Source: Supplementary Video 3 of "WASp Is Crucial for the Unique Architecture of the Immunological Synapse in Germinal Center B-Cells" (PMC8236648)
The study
The authors isolate germinal center B-cells from the spleens of mice immunized with sheep red blood cells, place them on planar lipid bilayers carrying Fab' fragments of an anti-B-cell-receptor antibody (a stand-in for membrane antigen), and test what the actin regulator WASp does where the cell contacts the bilayer.

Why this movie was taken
It follows F-actin live in the contact zone. Left panel, a wild-type cell (WT); right panel, a WASp-knockout cell (WKO). Both express Lifeact-GFP, which binds F-actin (green, labelled ACTIN). Imaging is by TIRF, so only fluorescence close to the bilayer is seen; the Fab' is not shown. Cells were kept at 37 °C and 5% CO2. One frame was acquired every 2 s; the printed clock (read as min:s) runs from 00:00 to 07:12, and some file frames are repeats. White scale bar: length not stated for the movie (3 µm in the paper's figures).

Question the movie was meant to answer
How is F-actin arranged in the contact zone over time, and does this differ between cells with and without WASp?

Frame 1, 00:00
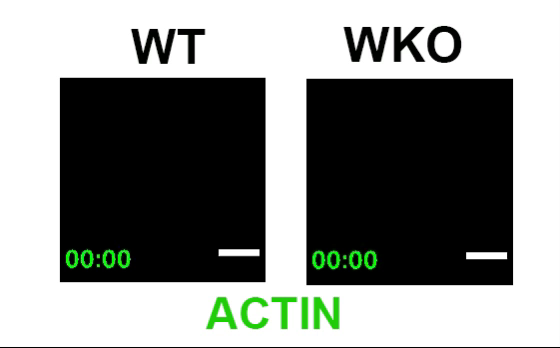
Germinal center B-cells use their B-cell receptor both to sense antigen and to physically pull it off the surface that presents it, so the actin cortex beneath the receptors matters. Here Fab' anti-receptor fragments on a fluid bilayer play the part of membrane antigen. In naive B-cells, receptor binding is known to trigger Arp2/3-driven branched actin growth that spreads the cell, followed by contraction that gathers receptor clusters centrally. Germinal center B-cells are reported to behave differently, holding antigen in small peripheral clusters and pulling on it with strong myosin-dependent force through actin-rich protrusions. WASp, activated by Cdc42 and phosphoinositides downstream of the receptor, switches on Arp2/3 and may build such structures. Its relative N-WASP, along with formins, could partly substitute, so the knockout asks which F-actin structures truly need WASp.

At 00:00 neither cell has established a detectable contact: both the wild-type and knockout fields lack Lifeact-GFP signal. Because TIRF excites only roughly the first 100–200 nm above the bilayer, the cells are probably still settling above it, with their cortical actin out of reach; the darkness does not mean they lack F-actin. This gives a pre-contact baseline for both genotypes.

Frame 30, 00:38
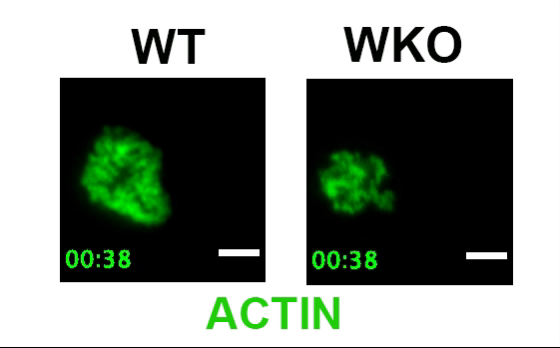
Both cells touch down and build a cortical F-actin network against the bilayer, but they reach it differently. The wild-type cell makes contact through a few small protrusions, the first a faint spot from about 00:04 that brightens by 00:12. A main patch and a smaller satellite then merge and spread outward until 00:38 into a broad, dense meshwork, brightest along one margin and thinner near the middle. If the bar is 3 µm, its edge advances roughly 0.1 µm/s, a plausible rate for receptor-triggered Arp2/3 branching pushing the membrane, though passive flattening would also add area.

The knockout cell first touches about 6 s later, at a single faint spot near 00:10, then through scattered F-actin foci from 00:16 to 00:24. These fill in and join with little outward growth, leaving a smaller, notched, gappier contact of about 21 µm² against 35 µm². WASp is therefore not needed to start actin assembly here; N-WASP or formins may suffice. Its loss may limit spreading, but the later landing and one cell per genotype leave that open.

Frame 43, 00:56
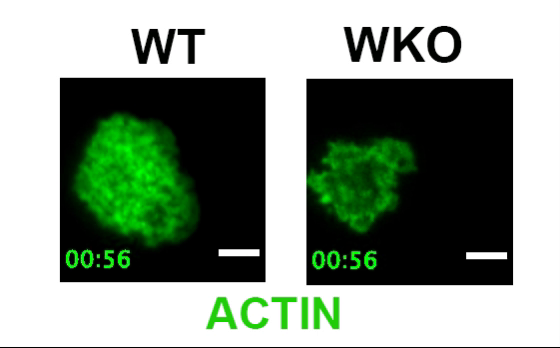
Both cells are still spreading, but they now organise F-actin differently. The wild-type cell fills the thin centre of its meshwork by about 00:52, so actin covers the whole contact as a dense carpet studded with bright, short-lived foci. Along one side it pushes out a smooth, dimmer fringe, probably a thin lamellipodium of new branched actin. If the bar is 3 µm, that edge still advances about 0.1 µm/s.

The knockout cell also extends, from about 00:44, through separate ragged lobes, one reaching the panel edge. Its interior thins as it grows, leaving F-actin mainly along the margin and lobe outlines. This weakens my earlier suggestion that WASp loss limits spreading: the later landing may explain much of the size difference. WASp may instead sustain Arp2/3-dependent foci in the interior, while N-WASP, WAVE or formins drive the edge. A centre lifted beyond TIRF range could also look depleted.

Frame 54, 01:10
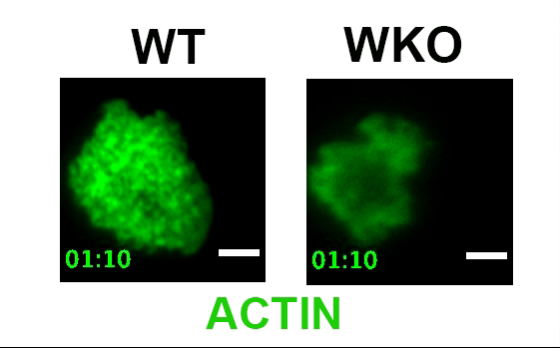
The wild-type cell is still spreading while it thickens its F-actin carpet, so new actin is being added both at the edge and across the interior. Its outer fringe and a new blunt protrusion on another side each advance about 1 µm in 14 s if the bar is 3 µm, slightly slower than before. Foci form and fade throughout the denser meshwork, consistent with continuing Arp2/3 nucleation, probably WASp-assisted. A small actin-poor patch near the fringe persists until 01:08 and is partly refilled by 01:10; local disassembly or membrane lifting could explain it.

The knockout cell also keeps spreading, mainly by widening one lobe, whose edge moves about 0.1 µm/s before 01:04. Its deep notches remain and its centre stays poorer in F-actin than its margin, so WASp is not needed for edge protrusion. The progressive blur by 01:10 suggests focus drift, so its dimming and lost foci cannot be read as actin disassembly.

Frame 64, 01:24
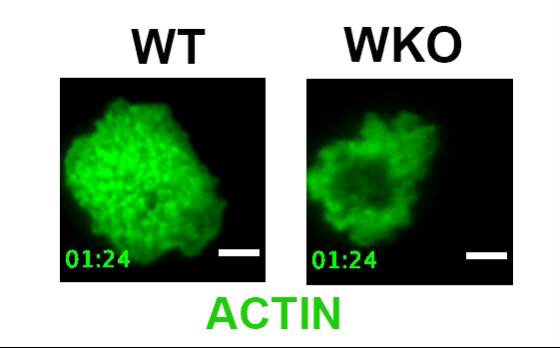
The wild-type cell keeps widening its contact under a continuous F-actin carpet, whereas the knockout cell now resolves into an F-actin ring around a depleted centre. In the wild-type cell, the fringe advances about 1 µm in 14 s if the bar is 3 µm. Protrusion also fills the notch between two neighbouring lobes and adds a new lobe on another margin. Interior foci keep remodelling, consistent with distributed Arp2/3 nucleation. The small actin-poor patch, which I described as partly refilling, is distinct again by 01:20 and persists, so local clearance or membrane lifting there is recurrent.

In the knockout cell, foci and ragged edges reappear from 01:12 to 01:16, supporting focus drift rather than actin loss. Its centre stays dark after refocusing, so blur does not explain the depletion. One lobe extends about 1 µm after 01:16, so edge assembly continues. WASp may help maintain central actin, but lifting is a serious alternative: interference reflection of the same pair (Supplementary Video 1) shows the knockout centre within a pale area, where the membrane is probably farther from the bilayer, while the wild-type interior stays dark and close.

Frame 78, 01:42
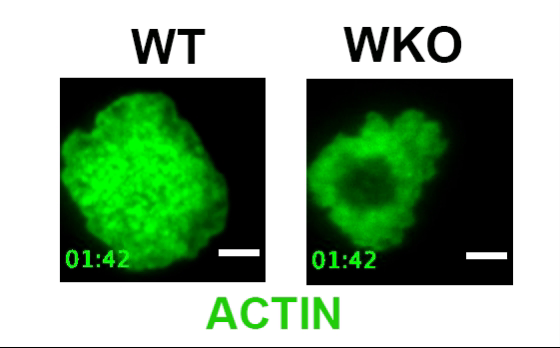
The wild-type cell's spreading is slowing while its edge becomes continuous. Its free margins gain only about 0.5 µm in 18 s if the bar is 3 µm, roughly a third to a half of the earlier rate; one side now meets the panel edge, so growth there is hidden. Protrusion instead closes the notch between two lobes by 01:40, leaving a smooth, dimmer fringe with a thin F-actin rim around a dense, foci-rich interior. This suggests a lamellipodial edge feeding, or abutting, a separately nucleated interior network, a part that may use WASp. Rising membrane tension could be slowing the edge. The actin-poor patch breaks into smaller gaps and largely fills by 01:42, so that clearance is temporary.

The knockout cell keeps its F-actin ring, with a depleted centre about 3.5 µm across, while one lobe advances under 1 µm. Actin fills the band, but inside the centre only a faint focus shows, around 01:30–01:38, and it does not build up. The defect is therefore spatial rather than a general failure of polymerisation. In interference reflection of the same cell (Supplementary Video 1) most of this gap is pale, so a raised membrane probably contributes to its darkness.

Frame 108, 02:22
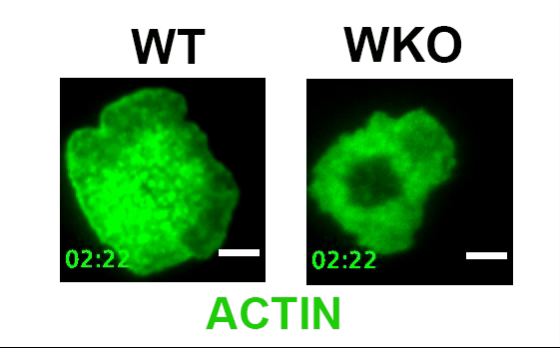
The wild-type cell has nearly stopped spreading and is sorting its F-actin into two zones: a thin peripheral lamella and a dense, foci-rich interior. Its far margin gains under 1 µm in 40 s if the bar is 3 µm, while the opposite edge withdraws slightly; both cells shift the same way, so some of this may be stage drift. From about 01:56 the lobes and one flank dim behind a thin F-actin rim, and by 02:16–02:22 the bright foci lie in a more compact, off-centre domain. Edge polymerisation balanced by disassembly or slow myosin-driven retrograde flow could cause this.

The knockout cell keeps its ring and a depleted centre of about 3.5 µm, yet its ragged lobe fills its notches and becomes a rounded, rimmed protrusion by 02:08. WASp is thus dispensable for a smooth, lamella-like edge. A focus appears inside the centre, near its border, from about 01:58 and is still faintly there at 02:22, so at least some actin there lies within TIRF range. The surrounding gap is pale in interference reflection of the same cell (Supplementary Video 1), which suggests that much of the central membrane is raised rather than simply bare of actin.

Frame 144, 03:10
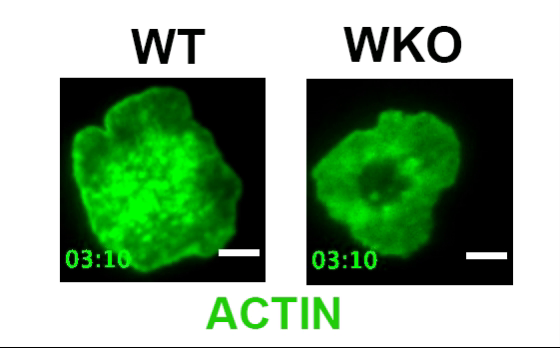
The wild-type cell has stopped spreading and is drawing its dense F-actin inward without shrinking its contact. Its margins hold to within about 0.5 µm, some of it stage drift shared by both cells. The foci-rich network, which nearly reached one flank at 02:22, retreats in stages to a smaller central domain by 03:10, leaving dim lamella behind a thin F-actin rim on most sides. Because the edge stays put, this is internal reorganisation rather than whole-cell contraction. Lamellar F-actin drifts inward at only about 0.01 µm/s, so slow flow could gather the network, while nucleation could also fade peripherally and persist centrally. The central foci lose half their pattern within about 10 s, so this network turns over quickly, whichever nucleator drives it.

The knockout cell almost stops growing and smooths its edge, but its centre remains F-actin-poor. That gap narrows from about 3.4 to 2.8 µm, and the focus inside it brightens from about 02:54, with brighter foci on its border by 03:10. Limited central assembly thus occurs without WASp. The band dims by about a tenth while total Lifeact-GFP signal holds and the contact grows slightly, which points to redistribution more than to bleaching or net loss.

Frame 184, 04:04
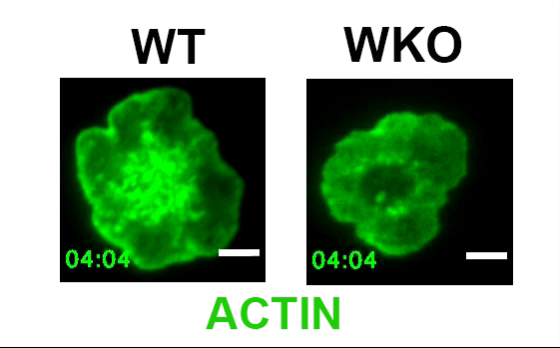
The wild-type cell keeps concentrating its F-actin centrally while its contact area holds. If the bar is 3 µm, the dense domain shrinks from about 6.7 to 5.9 µm across in 54 s, losing foci mainly along the lower flanks. Its border retreats only about 0.01 µm/s, close to the slow inward drift of F-actin in the lamella. Both are slow for lamellipodial retrograde flow, so gradual contraction or loss of peripheral nucleation fits better. The core stays bright while its mesh pattern half changes within about 10 s, so actin there is still being renewed, plausibly by Arp2/3. Behind the thin rim, lamella now surrounds most of the core.

The knockout cell also forms a smoother, dimmer periphery with rounded lobes, shifting about 0.5 µm without clear net spreading. By 04:04 foci line its F-actin-poor centre, and one bright focus persists inside, but no core assembles. The gap stays about 3 µm across, slightly more elongated. Its F-actin texture drifts inward as slowly as the wild-type cell's, so inward movement alone does not make a central network; local nucleation or retention must differ, or the raised, reflection-pale centre hides it. Peripheral thinning does not require WASp.

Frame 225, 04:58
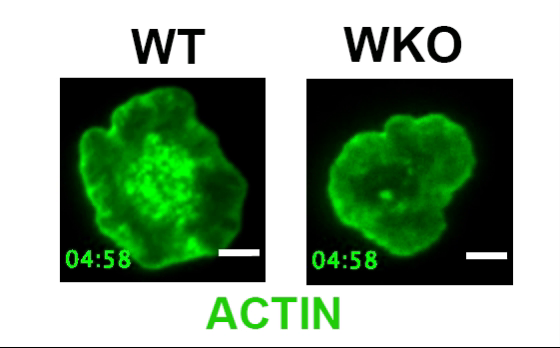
The wild-type cell now holds its F-actin in a distinct central network inside a dim lamella and thin rim. If the bar is 3 µm, the dense core narrows from about 6 to 5.3 µm while the cell outline barely changes, apart from a slight drift. By 04:48–04:58 the core is a cluster of discrete foci that keep changing, so its actin is probably being renewed rather than merely stored. A bright patch also appears at the lower margin at 04:48 and intensifies by 04:58. Peripheral assembly is therefore not shut off everywhere, which weakens simple loss of edge nucleation as the cause of the narrowing.

The knockout cell thins the inner part of its band too, leaving a sharper, slightly brighter rim, and most foci lining its centre disappear by 04:58, so the ring fades into a broad, actin-poor interior. One central focus persists throughout and reaches its brightest from about 04:36, perhaps built by N-WASP or formins, but does not seed a network. The cell moves about 0.6 µm without net spreading, partly through stage drift. Rim maintenance thus appears WASp-independent. Sustained central assembly may need WASp, but only about half of the widened actin-poor interior is pale in reflection (Supplementary Video 1), so lifting explains part of the deficit and not clearly all of it.

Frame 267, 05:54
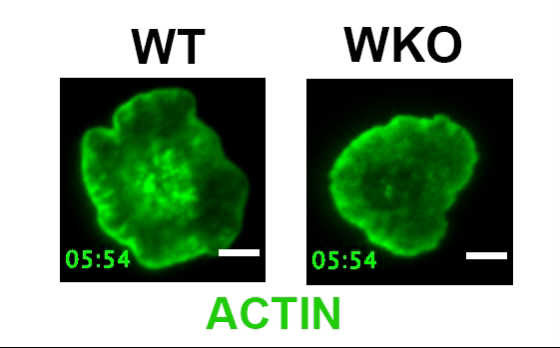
The wild-type cell maintains its central F-actin network, but the network is becoming smaller and sparser while the contact outline holds. If the bar is 3 µm, the core narrows from about 5.3 to 4.6 µm, at about the same pace as before, and its foci dim. Bleaching alone is unlikely, because the margin stays equally bright and a new bright patch forms within the core by 05:44. Central assembly therefore continues but may now lag behind disassembly. It is also slower to renew: the foci pattern takes about 20 s to half change, against about 10 s earlier. The lower-margin patch disperses, while short inward-pointing F-actin streaks become clearer along one flank from about 05:26. These could be bundles or small membrane folds.

The knockout cell repeatedly closes and reopens the shallow notch between its upper lobes, closing it around 05:06–05:14 and 05:34–05:38, so its edge still protrudes and withdraws locally without WASp. Its long-lived central focus dims from about 05:18 and splits in two by about 05:36, but both parts remain at 05:54. A WASp-independent structure can thus persist centrally, yet central actin stays scarce and no network forms. Whether WASp loss or a raised membrane is the main cause remains open.

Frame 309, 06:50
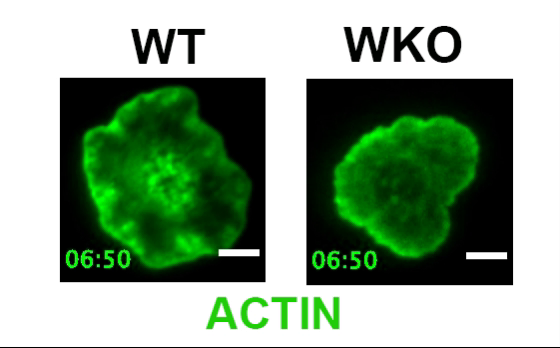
The wild-type cell keeps its central F-actin network inside a stable contact while actin now also accumulates at separate sites near the edge. If the bar is 3 µm, the core narrows from roughly 4.6 to 4.2 µm, and its foci rearrange into a perforated mesh. A bright cluster on its lower flank forms by 06:04 and fades by about 06:32, so some turnover continues, but the core as a whole is stabilising: its pattern now takes more than 30 s to half change. Slower nucleation, bundling or crosslinking could each do this. Patches brighten along the lower and left margins between about 06:22 and 06:50 as the lamella between them and the core thins. Core and edge assembly may therefore draw on a shared actin pool, though local folding or closer membrane contact could also brighten the margin. Faint curved fibres in the lamella around 06:12–06:22 might be formin-built actomyosin arcs, but their identity is untested.

The knockout cell keeps its rim and rounds its lobes, with the upper notch still closing and reopening. The last pair of central foci fades by about 06:10, leaving faint, scattered ones in a broad dim interior, and no core builds. Edge maintenance clearly continues without WASp; the missing core is consistent with a central need for it.

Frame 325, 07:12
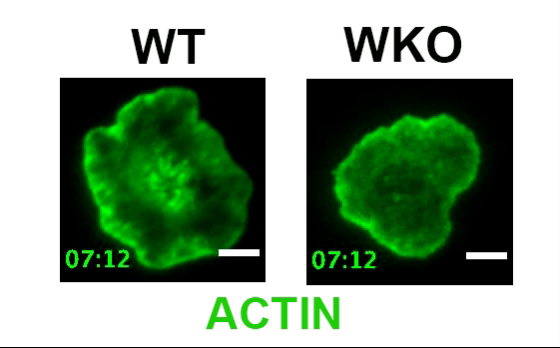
The wild-type cell ends the movie with a central F-actin network still running inside a stable contact. If the bar is 3 µm, the core shrinks a little further, from about 4.2 to 3.9 µm, so its slow narrowing has not clearly stopped. Its perforated mesh rearranges into short, roughly radial streaks by 07:12, consistent with slow turnover, perhaps with some bundling or myosin pull. The patches along the left and lower margins fade without clear core growth, which gives no support to my suggestion of a shared actin pool.

The knockout cell remains active at its edge: a small pointed protrusion emerges on the left margin by 07:00, reaches about 0.4 µm at 07:04 and is largely withdrawn by 07:12, while the upper border becomes scalloped. Its interior holds only a few faint foci in an actin-poor area roughly 5–6 µm wide, darkest in a disc of about 3.5 µm. In this pair, rim dynamics persist without WASp, whereas the central network never forms. Interference reflection of the same pair (Supplementary Video 1) still shows pale, probably raised areas in the knockout interior and close contact in the wild-type one, so membrane height and cell-to-cell variation limit what can be assigned to WASp. Antigen pulling was not seen.

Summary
Germinal center B-cells touching surrogate antigen build cortical F-actin against the bilayer, probably through Arp2/3 downstream of the B-cell receptor. The wild-type cell first touches at about 00:04, the knockout at about 00:10 with scattered foci from 00:16. The wild-type cell spreads at about 0.1 µm/s (if the bar is 3 µm), and by 01:10 a dense, foci-rich carpet covers its contact. Spreading nearly stops by 02:22, with no later contraction of the outline. Within it, the dense network narrows from about 6.7 µm at 03:10 to 4.2 µm at 06:50 and 3.9 µm at 07:12, leaving dim lamella behind a thin rim. Its renewal slows: the foci pattern half changes in about 10 s at 04:00 but takes over 30 s after 06:00, ending as short, roughly radial streaks.

The knockout cell also protrudes, reaching about 90 µm² against 121 µm². Its interior thins by 00:56 and a ring surrounds a depleted centre by 01:24. From about 04:18 the inner band fades into a broad dim interior inside a sharp rim. One central focus lasts from about 01:58 to 06:10, splitting in two near 05:36. No central network forms.

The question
The movie answers partly. For this pair the difference is clear: the wild-type cell first fills its contact with F-actin (01:10), then keeps a central foci-rich network inside lamella and rim (02:22, 04:58, 07:12). The cell lacking WASp forms a ring with an F-actin-poor centre (02:22), then a rim around a dim interior with sparse foci (04:58, 07:12). WASp is thus not needed for edge protrusion or the rim, and may be needed for the central network. Two things hold back a firmer answer. Interference reflection of the same pair (Supplementary Video 1) shows 84–92% of the knockout's gap as pale, probably raised membrane from 01:24 to 04:04, while the wild-type centre stays close to the bilayer. TIRF would then miss some central actin, or WASp loss may act partly by letting the centre lift. The pale area and the later, wider gap do not match exactly, so lifting is not the whole story. Second, in naive splenic B-cells losing N-WASP, not WASp, reduces inner actin foci (PMC10715734), so a WASp role here would be special to germinal center cells and needs more than one cell per genotype. The movie does not test antigen extraction.

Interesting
First, the wild-type lamella loses over 40% of its signal between 02:22 and 07:12 while its rim stays equally bright, and the knockout band also thins as its rim strengthens. A rim that holds its signal argues against simple bleaching. A WASp-independent switch, perhaps cofilin disassembly or myosin contraction, is possible; confidence is moderate, and cofilin or myosin II inhibition would test it.

Second, F-actin in both cells drifts inward at only about 0.01 µm/s, yet only the wild-type cell has a core, which narrows and stabilises. Flow alone therefore does not explain the core; local nucleation or retention probably does. FRAP and labelled Arp2/3, with and without blebbistatin or CK-666, would separate these. In the Fab' recording of the same wild-type cell (Supplementary Video 2) the brightest receptor patches lie beside the core rather than over it, though uneven illumination makes this tentative.

Third, a knockout focus persists for about four minutes without seeding a network. It could be an N-WASP-driven or formin-built structure, or an endocytic site. Its persistence is fairly certain, but its identity is a guess. N-WASP or formin inhibition, clathrin labelling and a membrane dye would test this, and the dye would also measure how far the centre lifts.

